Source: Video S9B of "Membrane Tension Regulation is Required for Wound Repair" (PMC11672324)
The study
The authors wound the plasma membrane of cultured primary human umbilical vein endothelial cells (HUVEC) with a two-photon laser, film the response, and test how membrane tension and membrane trafficking relate to repair.

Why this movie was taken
It belongs to a set comparing cells grown on collagen-coated polyacrylamide gels that are soft (0.2 kPa) or stiff (20 kPa). This cell is on a 20 kPa gel. Single confocal panel. Magenta is FM4-64, a membrane-impermeable lipid dye in the medium: it weakly labels the outer membrane, including protrusions and ruffles, and fluoresces more strongly if it enters a cell and binds internal membranes. The red triangle marks the wound site; the small circle in the first frame appears to outline the laser target (about 2.5 µm²). Time 0 is wounding; the printed clock (min:s) runs from -00:02 to 02:00 over 100 frames, about 1.2 to 1.3 s apart. Scale bar 10 µm (value taken from the companion movies).

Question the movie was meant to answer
How does the FM4-64 signal change over time and space in a cell on a stiff gel after a laser wound, and does the membrane reseal?

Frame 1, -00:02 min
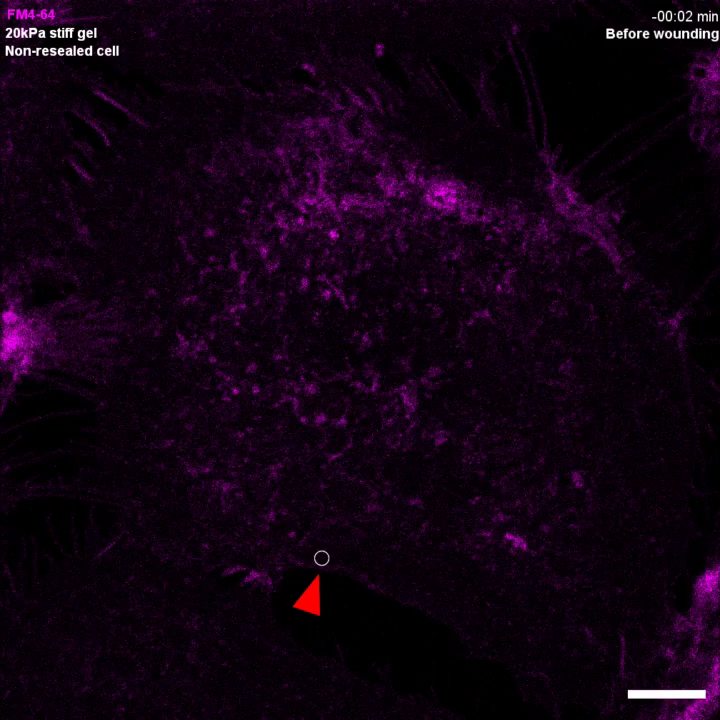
This endothelial cell still keeps its plasma membrane sealed, so FM4-64 is confined mostly to lipid it can reach from the medium. The dye picks out thin fibres bridging the gaps to neighbouring cells, brighter folded or ruffled membrane along the margin farthest from the target, and scattered puncta and short threads across the cell body. Those puncta are probably small surface folds plus endosomes that took up dye by normal endocytosis; one optical plane cannot separate them. The nuclear envelope and ER, which would bind dye strongly if it got in, do not stand out, so the barrier is intact.

The laser target lies in thin, dim cytoplasm at the cell's edge, beside a cell-free gap. A hole there would let in calcium and dye together. In HUVEC, calcium entry makes early endosomes near a wound fuse with the plasma membrane, and this supply of membrane is needed for resealing (PMC10161044). On stiff substrates, cells generally spread and pull harder, and the idea being tested is that membrane tension then holds a hole open. That link is not a given: in fibroblasts and neurons, effective membrane tension did not depend on gel stiffness (PMC9887938).

FM4-64 reports the leak: in this assay a plateau is read as resealing and a continued rise as failure (PMC10161044). The authors label this cell non-resealed, but nothing has been breached yet.

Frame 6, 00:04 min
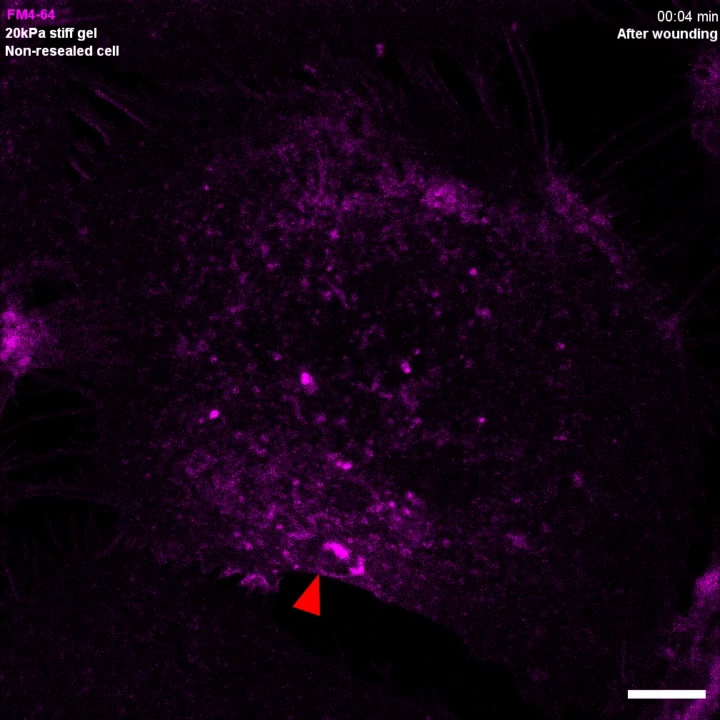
The laser has breached the membrane, and FM4-64 is entering and binding internal lipid. Within about a second of wounding, a bright crescent forms beside the target, probably torn plasma membrane and adjacent organelles meeting dye at the hole. By 00:04 it has split into two patches, so the damaged membrane is being rearranged, though this does not show closure. A fainter haze advances from the wound into the cell body, mostly inward and to one side, as expected if dye diffuses in and is slowed by binding ER and vesicles.

Separate bright puncta also switch on between about 00:02 and 00:03, some 24–28 µm from the wound and ahead of the haze. They may be vesicles opening to the medium: calcium crosses a cell faster than FM4-64, and in wounded HUVEC late endosomes and lysosomes fuse with the surface both near and far from the wound (PMC10161044). Traces of dye that cross the cytosol and concentrate in lipid-rich compartments could look the same. Neither calcium nor fusion is imaged here. Four seconds is too early to judge resealing.

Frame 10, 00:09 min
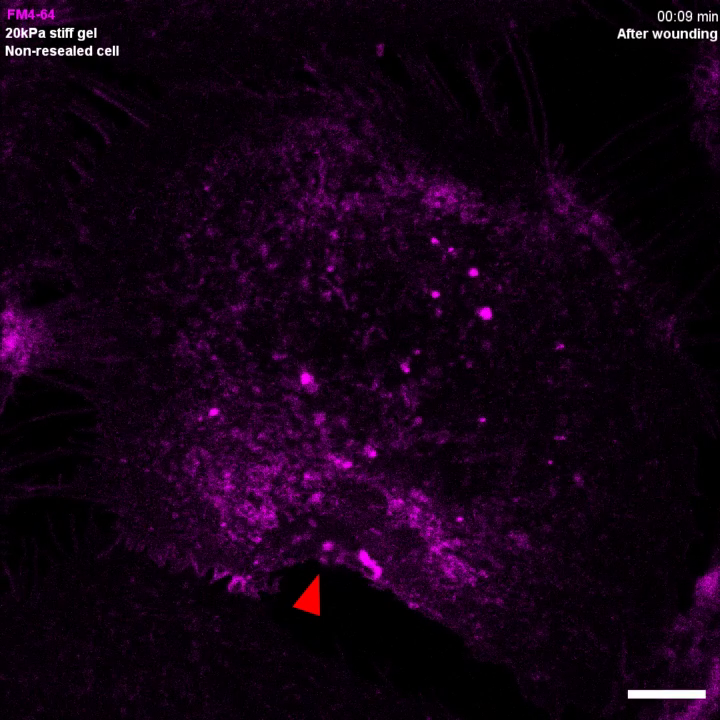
The wound is still leaking: FM4-64 keeps loading internal membranes on both sides of it, and the label grows brighter and more vesicular instead of levelling off. At the same time the injured edge gives way. From about 00:07 a dim zone opens between the wound and the labelled organelles, and by 00:09 the cell margin beside the gap bows inward by about 1 µm, while flanking points stay pinned as bright spikes. Probably cortical tension, perhaps with calcium-driven actomyosin contraction, is pulling cytoplasm and organelles back from adhesions that still hold. Local ER breakdown or membrane leaving the focal plane could also dim this zone.

The two patches at the hole draw together into one rod, which suggests that torn membrane is being gathered, not that the hole is plugged.

More puncta switch on by 00:06, some more than 40 µm away and well ahead of the haze, then persist. This keeps open the idea of remote vesicles opening to the medium, though any membrane they add there has evidently not closed this wound.

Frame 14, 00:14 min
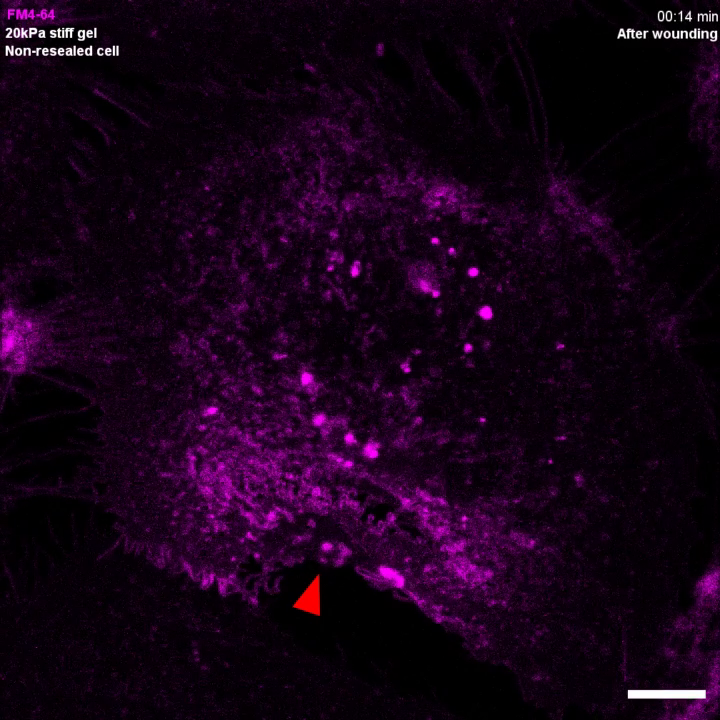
The wound is still open to FM4-64, and the damaged edge is now coming apart internally. Labelled membrane brightens on both sides of the wound and resolves into a coarse mesh with dark pores, which probably means dye is filling ER that is fragmenting or swelling.

At about 00:13, ragged voids a few micrometres wide open in the dim zone behind the rim, as dark as the cell-free gap; smaller ones appear among the pinned spikes. The margin itself moves little, so a strip of edge stays anchored while the cytoplasm behind it parts. This favours tearing or retraction under tension over simple defocus, though swollen vacuoles could also look empty.

The rod slides about 3 µm along the margin, away from the wound, trailing a thin streak. Any patch it carries is not covering the hole.

Distant puncta keep switching on, and beside one a diffuse cloud grows from 00:12, perhaps a vesicle opening to the medium. None of this has slowed dye entry.

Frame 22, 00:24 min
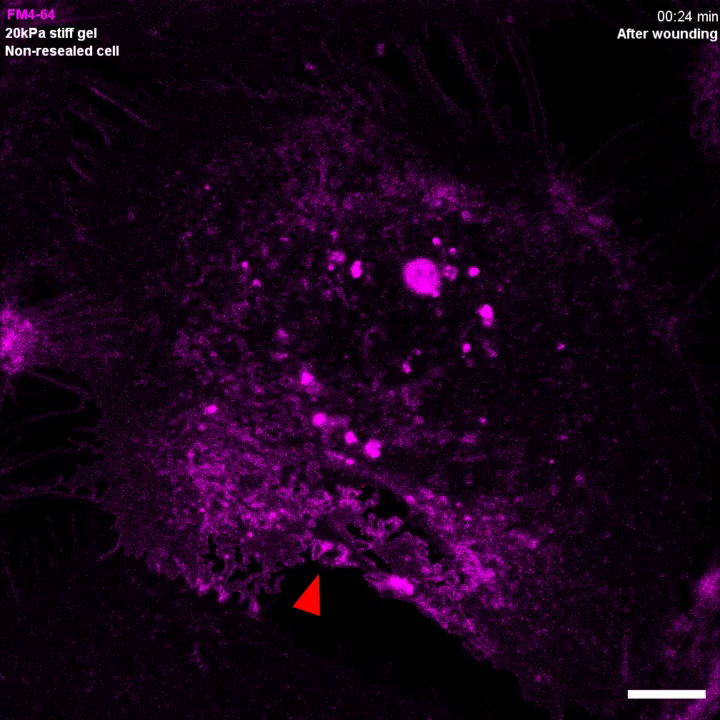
The injured edge keeps breaking up, with no sign of a seal. From about 00:15 the dark voids behind the rim lengthen, and new ones open on both sides of the wound, leaving cytoplasmic islands joined by thin FM4-64-labelled strands. Their scalloped borders do not round up as a free hole under even tension would, so adhesions or remaining cytoskeleton probably pin parts of the sheet while it parts between them. Swollen internal compartments remain possible. Membrane at the wound folds into a brighter ribbon but does not cover the damage, and the rod has nearly stopped moving.

The broad haze now brightens and advances little, perhaps because dye binds nearby membrane; this alone does not show resealing.

Far from the wound, the diffuse cloud brightens into a filled, rounded body about 4–5 µm wide. I had suggested a vesicle opening; it is too large for an ordinary one, so a surface bleb or swollen, membrane-rich compartment is likelier.

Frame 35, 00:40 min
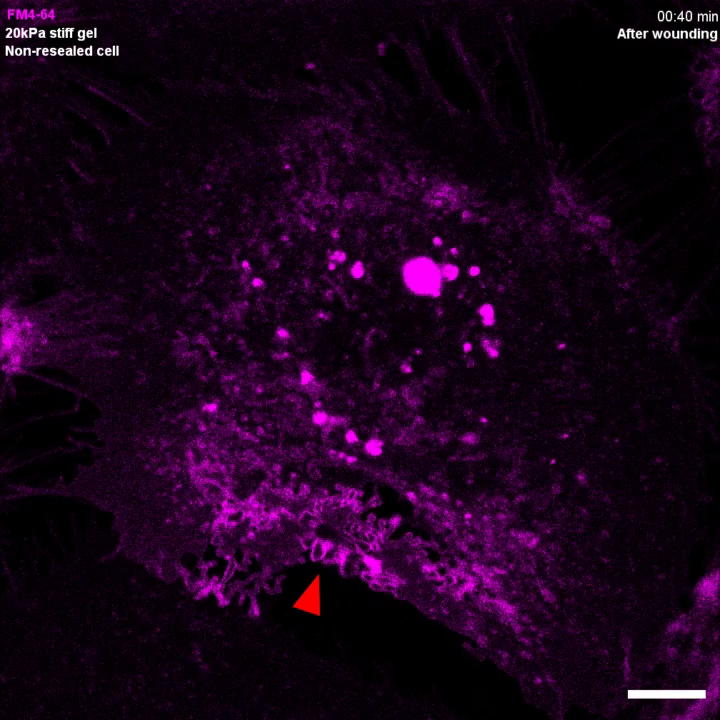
The torn edge is losing its hold and recoiling, without visibly sealing. The FM4-64-rich rod, at rest since about 00:22, slides about 4 µm back toward the wound, some 2.5 µm of it between 00:31 and 00:33, then nearly holds. So abrupt a move suggests that an adhesion or strand gave way. The membrane between it and the wound buckles into loops, as if slack, and still forms no continuous cover.

On the opposite flank, dark voids enlarge while the sheet shrinks into winding, labelled ribbons. This favours retraction or breakdown of thin cytoplasm around remaining attachments, though fragmenting ER could contribute.

The haze dims 10–20 µm inward of this flank as label concentrates in the ribbons, probably because membrane there is collapsing. Farther into the cell body, however, diffuse label between the puncta keeps rising, to about 1.5 times its level before wounding, while an uninjured neighbour does not brighten. Dye is therefore still entering and spreading, which argues against a seal. The distant rounded body and its smaller neighbour also keep filling, along with several puncta, by a route this movie cannot identify.

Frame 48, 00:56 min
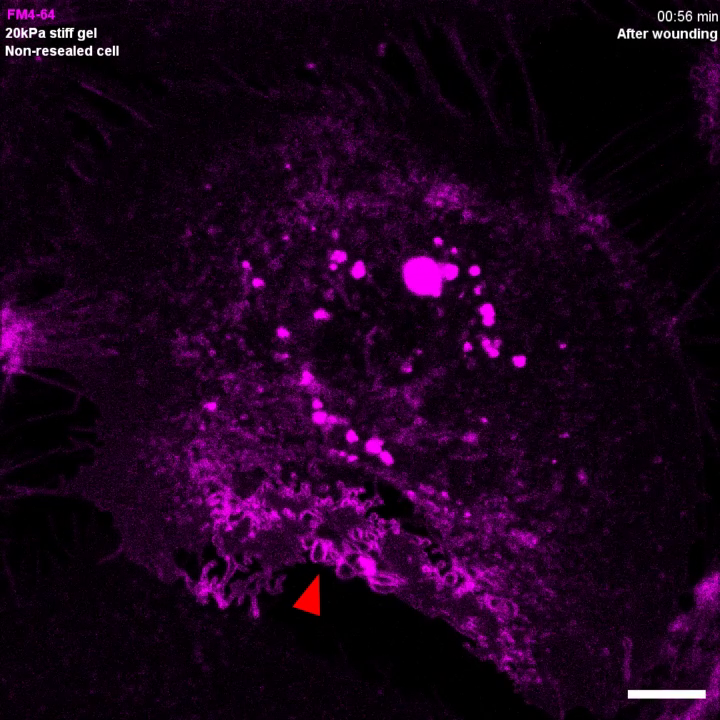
The injured cell is still loading FM4-64 and its edge is still opening, so there is no sign of a seal. Diffuse label between the puncta of the cell body climbs to about 1.6 times its level before wounding, including on the far side of the probable nucleus. The outer margin barely moves, but on the opposite flank the outermost dark void nearly doubles, from about 5.5 to 9.5 µm², as the sheet behind the ribbons draws back.

At the wound, the FM4-64-rich rod opens into loops, probably as gathered membrane unfolds or vesiculates. Along the margin beyond it, fine haze coarsens into rings and loops, so membrane breakdown is spreading along the edge. Smooth, weakly labelled patches widen between the ribbons. They remain brighter than the cell-free gap, so they are probably thin plasma membrane cleared of ER, not holes through the cell.

Individual puncta still switch on around the probable nuclear region: one about 32 µm from the wound by 00:43, another at 16 µm by 00:47, another at 36 µm by 00:51. This order does not follow distance, which favours separate compartments gaining dye, perhaps by opening to the medium, over a single advancing front. The large rounded body hardly grows now.

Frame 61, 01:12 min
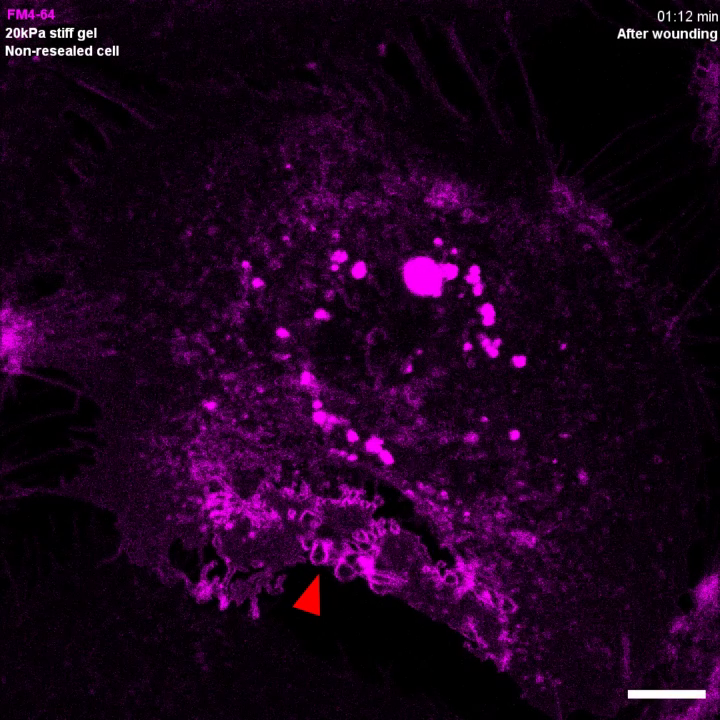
The injured edge is still tearing away from the cell body while dye continues to enter. Two dark voids behind the wound lengthen toward each other, and by about 01:05–01:07 they join, apart from faint strands, into a curved slit roughly 14 µm long, nearly as dark as the cell-free gap. The slit runs parallel to the margin, which itself hardly moves. The cytoplasm is therefore probably parting under residual tension while adhesions hold the outer strip, although fusing swollen vacuoles remain possible. The outermost void on the opposite flank also grows, to about 13 µm².

Within the outer strip, the FM4-64-labelled loops round up into rings and scalloped rims around smooth, faint patches. This fits ER and torn membrane vesiculating and withdrawing. The same coarsening continues along the margin beyond the wound.

One more punctum switches on about 30 µm away by 00:59, and the large body stays unchanged. Diffuse label in the cell body rises more slowly than in the first seconds but has not stopped, now about 1.7 times its level before wounding. A resealed membrane should have brought it to a plateau, so the barrier is probably still open.

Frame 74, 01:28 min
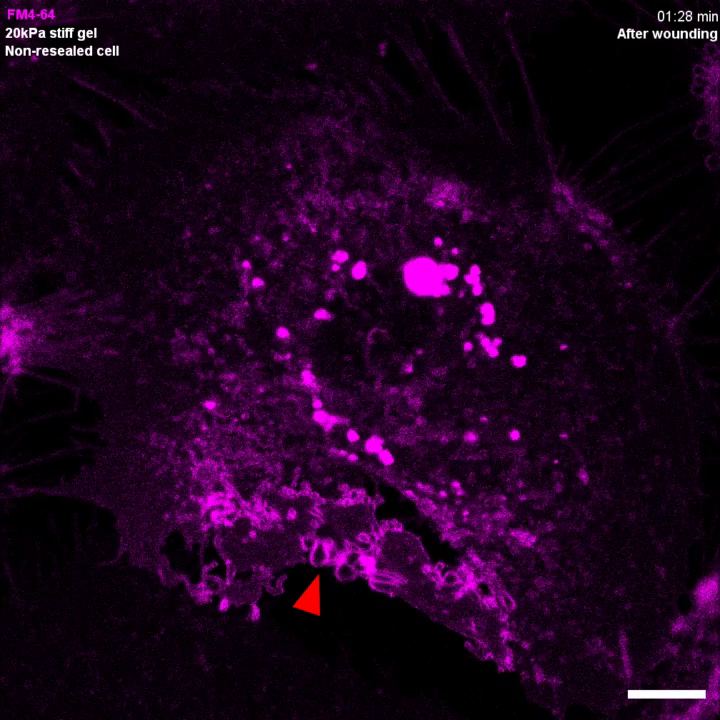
The injured cell now changes slowly, but it neither seals nor stops opening. The curved slit behind the wound gains about a fifth in area and its narrow part darkens to the level of the cell-free gap; the outermost void on the opposite flank widens from about 13 to 17 µm². The margin hardly moves, so remaining adhesions probably hold the outer strip while the cytoplasm behind it goes on relaxing or breaking down.

Within that strip, FM4-64-labelled loops draw together into tighter clusters, and the smooth, faint patches between them gain clearer, rounded rims. On the opposite flank, the hanging ribbons shorten and curl, some ending in bright knobs. ER and torn membrane are probably still vesiculating and withdrawing to the patch borders, leaving thin plasma membrane behind; passive rounding of slack membrane could look the same.

Most bright distant compartments hold their size and position, but a new punctum switches on just beyond the slit, about 20 µm from the wound, from 01:16. Diffuse label in the cell body also keeps climbing, to about 1.8 times its level before wounding. Dye is thus still reaching membrane that had not been labelled, as expected of a cell that has not resealed.

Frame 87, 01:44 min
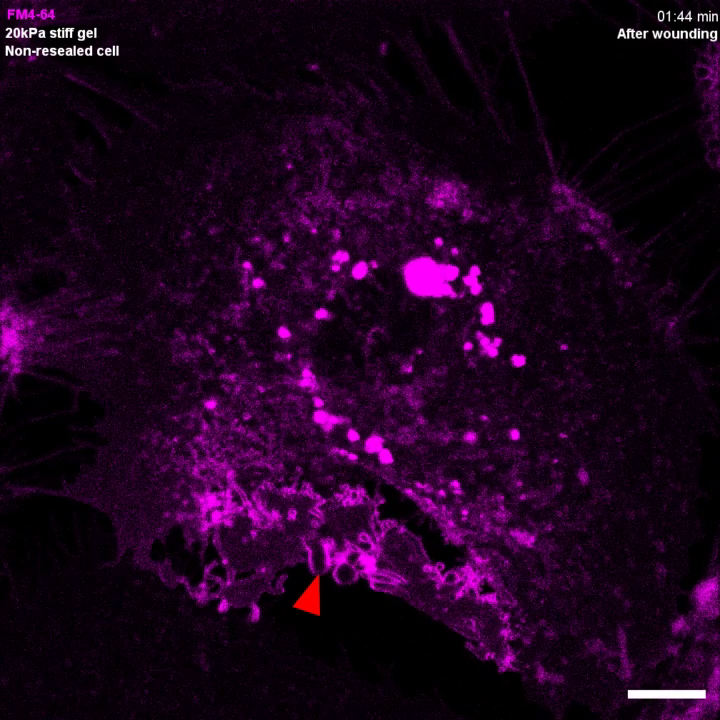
The torn edge continues its slow breakdown, and the quickest change is at the wound itself. There, two adjoining FM4-64-labelled loops merge or unfold between about 01:33 and 01:39 into one elongated loop roughly 4–5 µm long, with a clear interior, while its neighbour becomes a rounder ring. Slack or vesiculated membrane is probably opening out as its folds or contacts give way. One focal plane cannot tell fusion from unfolding, and neither makes a continuous cover.

On the opposite flank, the outermost void has almost stopped growing, at about 18 µm², and the smaller gap between the smooth patch and the outer ribbons narrows. The smooth patches in the outer strip carry their internal label mainly along scalloped borders, which fits continued withdrawal of ER from thin plasma membrane. The long slit widens only slightly and the outer margin stays almost still, so little tension seems left to release.

The large distant body and most established puncta hold steady, while one more, about 39 µm from the wound, gains label late. Diffuse label in the cell body still rises, to about 1.9 times its level before wounding. Its steady climb beside persistent gaps is better explained by a continuing leak than by a restored barrier.

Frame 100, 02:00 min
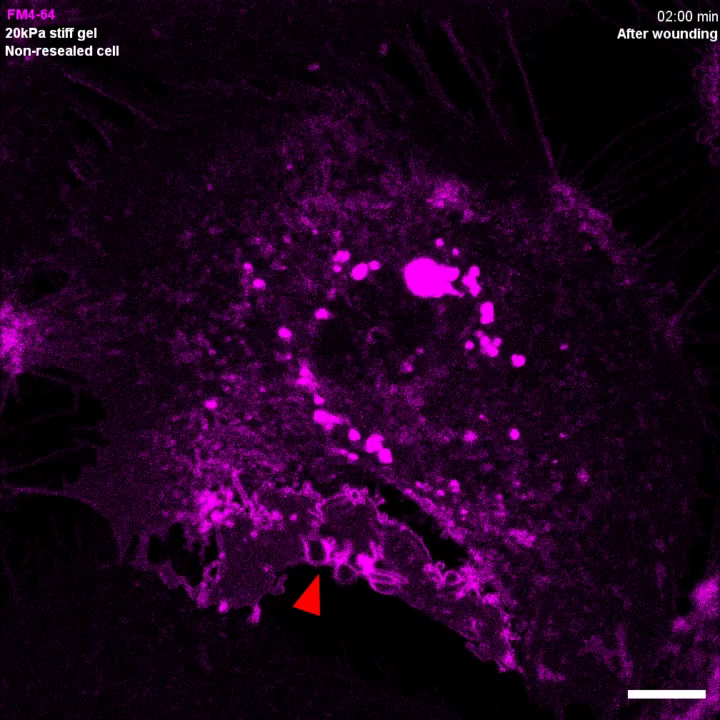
Two minutes after wounding, the injured cell is still taking up FM4-64 while its edge simplifies into rounded membrane. Diffuse label in the cell body has doubled from its level before wounding and is still edging up, more slowly than before, whereas an uninjured neighbour has not brightened. This continued rise fits the authors' non-resealed label, since resealing should have produced a plateau.

At the wound, the elongated loop shortens and widens into a rounder ring about 3 µm across, as slack membrane would once whatever stretched it lets go. On the opposite flank, the dark gap between the smooth patch and the outer ribbons closes between about 01:44 and 01:49, and the two run together into one smooth, rimmed sheet reaching the margin. Thin membrane probably spread or fused across the gap, although membrane returning to the focal plane would look the same. It is a local joining, away from the wound, and it does not visibly stop dye uptake.

The long slit and the outermost void stay open, the margin holds, and the distant compartments hardly grow. Folds between neighbouring patches in the outer strip thin out. Tension, my proposed driver of the parting, was never measured here.

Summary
The plasma membrane of this endothelial cell keeps FM4-64 outside until the laser breaches it at a thin edge; the dye then enters and binds internal membrane. By 00:04 label loads beside the wound and spreads inward, while separate puncta light up far ahead of this haze. From 00:07 to 00:24 cytoplasm behind the rim withdraws and parts, leaving dark voids between labelled ribbons. A membrane clump snaps back near 00:31–00:33, two voids join into a slit at 01:05–01:07, and a void on the opposite flank grows to about 18 µm². The remaining membrane rounds into loops around smooth patches, one of which joins the outer ribbons near 01:44–01:49. The fast rise slows after about 00:20, but diffuse label deep in the cell keeps climbing to 02:00, reaching twice its starting level.

In HUVEC, calcium-triggered fusion of early endosomes supplies membrane needed for resealing (PMC10161044). Here tension pulling against fixed adhesions may have opened the edge faster than repair could close it, but neither tension nor calcium was imaged, and membrane tension need not follow gel stiffness (PMC9887938).

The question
The movie shows where and when FM4-64 rises, and its time course supports failure to reseal. Label rises first at the wound (00:04), brightens on both flanks by 00:14, concentrates in ribbons and loops (00:40–02:00), and spreads slowly through the cell body throughout. An uninjured neighbour does not brighten. In this assay a plateau marks repair and a continued rise marks failure (PMC10161044). The companion cells behave differently: in the resealed cell on the same stiffness, label near the wound peaks by about 00:24 and returns to baseline by about 01:12, and in the soft-gel cell whole-field signal is nearly flat after about 00:24. Here it never becomes flat, although the slope falls late. A smooth patch with a bright rim also forms in the resealed stiff-gel cell, so such patches alone do not show failure. Clipping hides further loading in the brightest bodies, and one cell cannot show that stiffness prevented repair.

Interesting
1. Remote puncta appear around the probable nucleus with no clear order by distance (00:02–01:45), while no continuous nuclear envelope becomes labelled. Wounded HUVEC do fuse lysosomes across the cell, though this is dispensable for resealing (PMC10161044); lipid-rich compartments binding dye that has crossed the cytosol are the main alternative. I am moderately sure that a single front does not explain them. Test: image LAMP1-pHluorin with a calcium reporter, with and without calcium.

2. One distant compartment swells from a diffuse cloud (00:14) into a body more than 5 µm across (00:40), then hardly grows. It may be a bleb or a swollen, fused compartment; I am unsure which. Test: fast z-stacks with plasma-membrane and lysosome markers.

3. The edge sheet parts behind a fixed margin, leaving smooth patches rimmed by loops. This suggests ER vesiculation and tearing between adhesions; I am fairly sure of the parting, less of its cause. Test: label ER, actin and paxillin, measure tension, and inhibit myosin II.

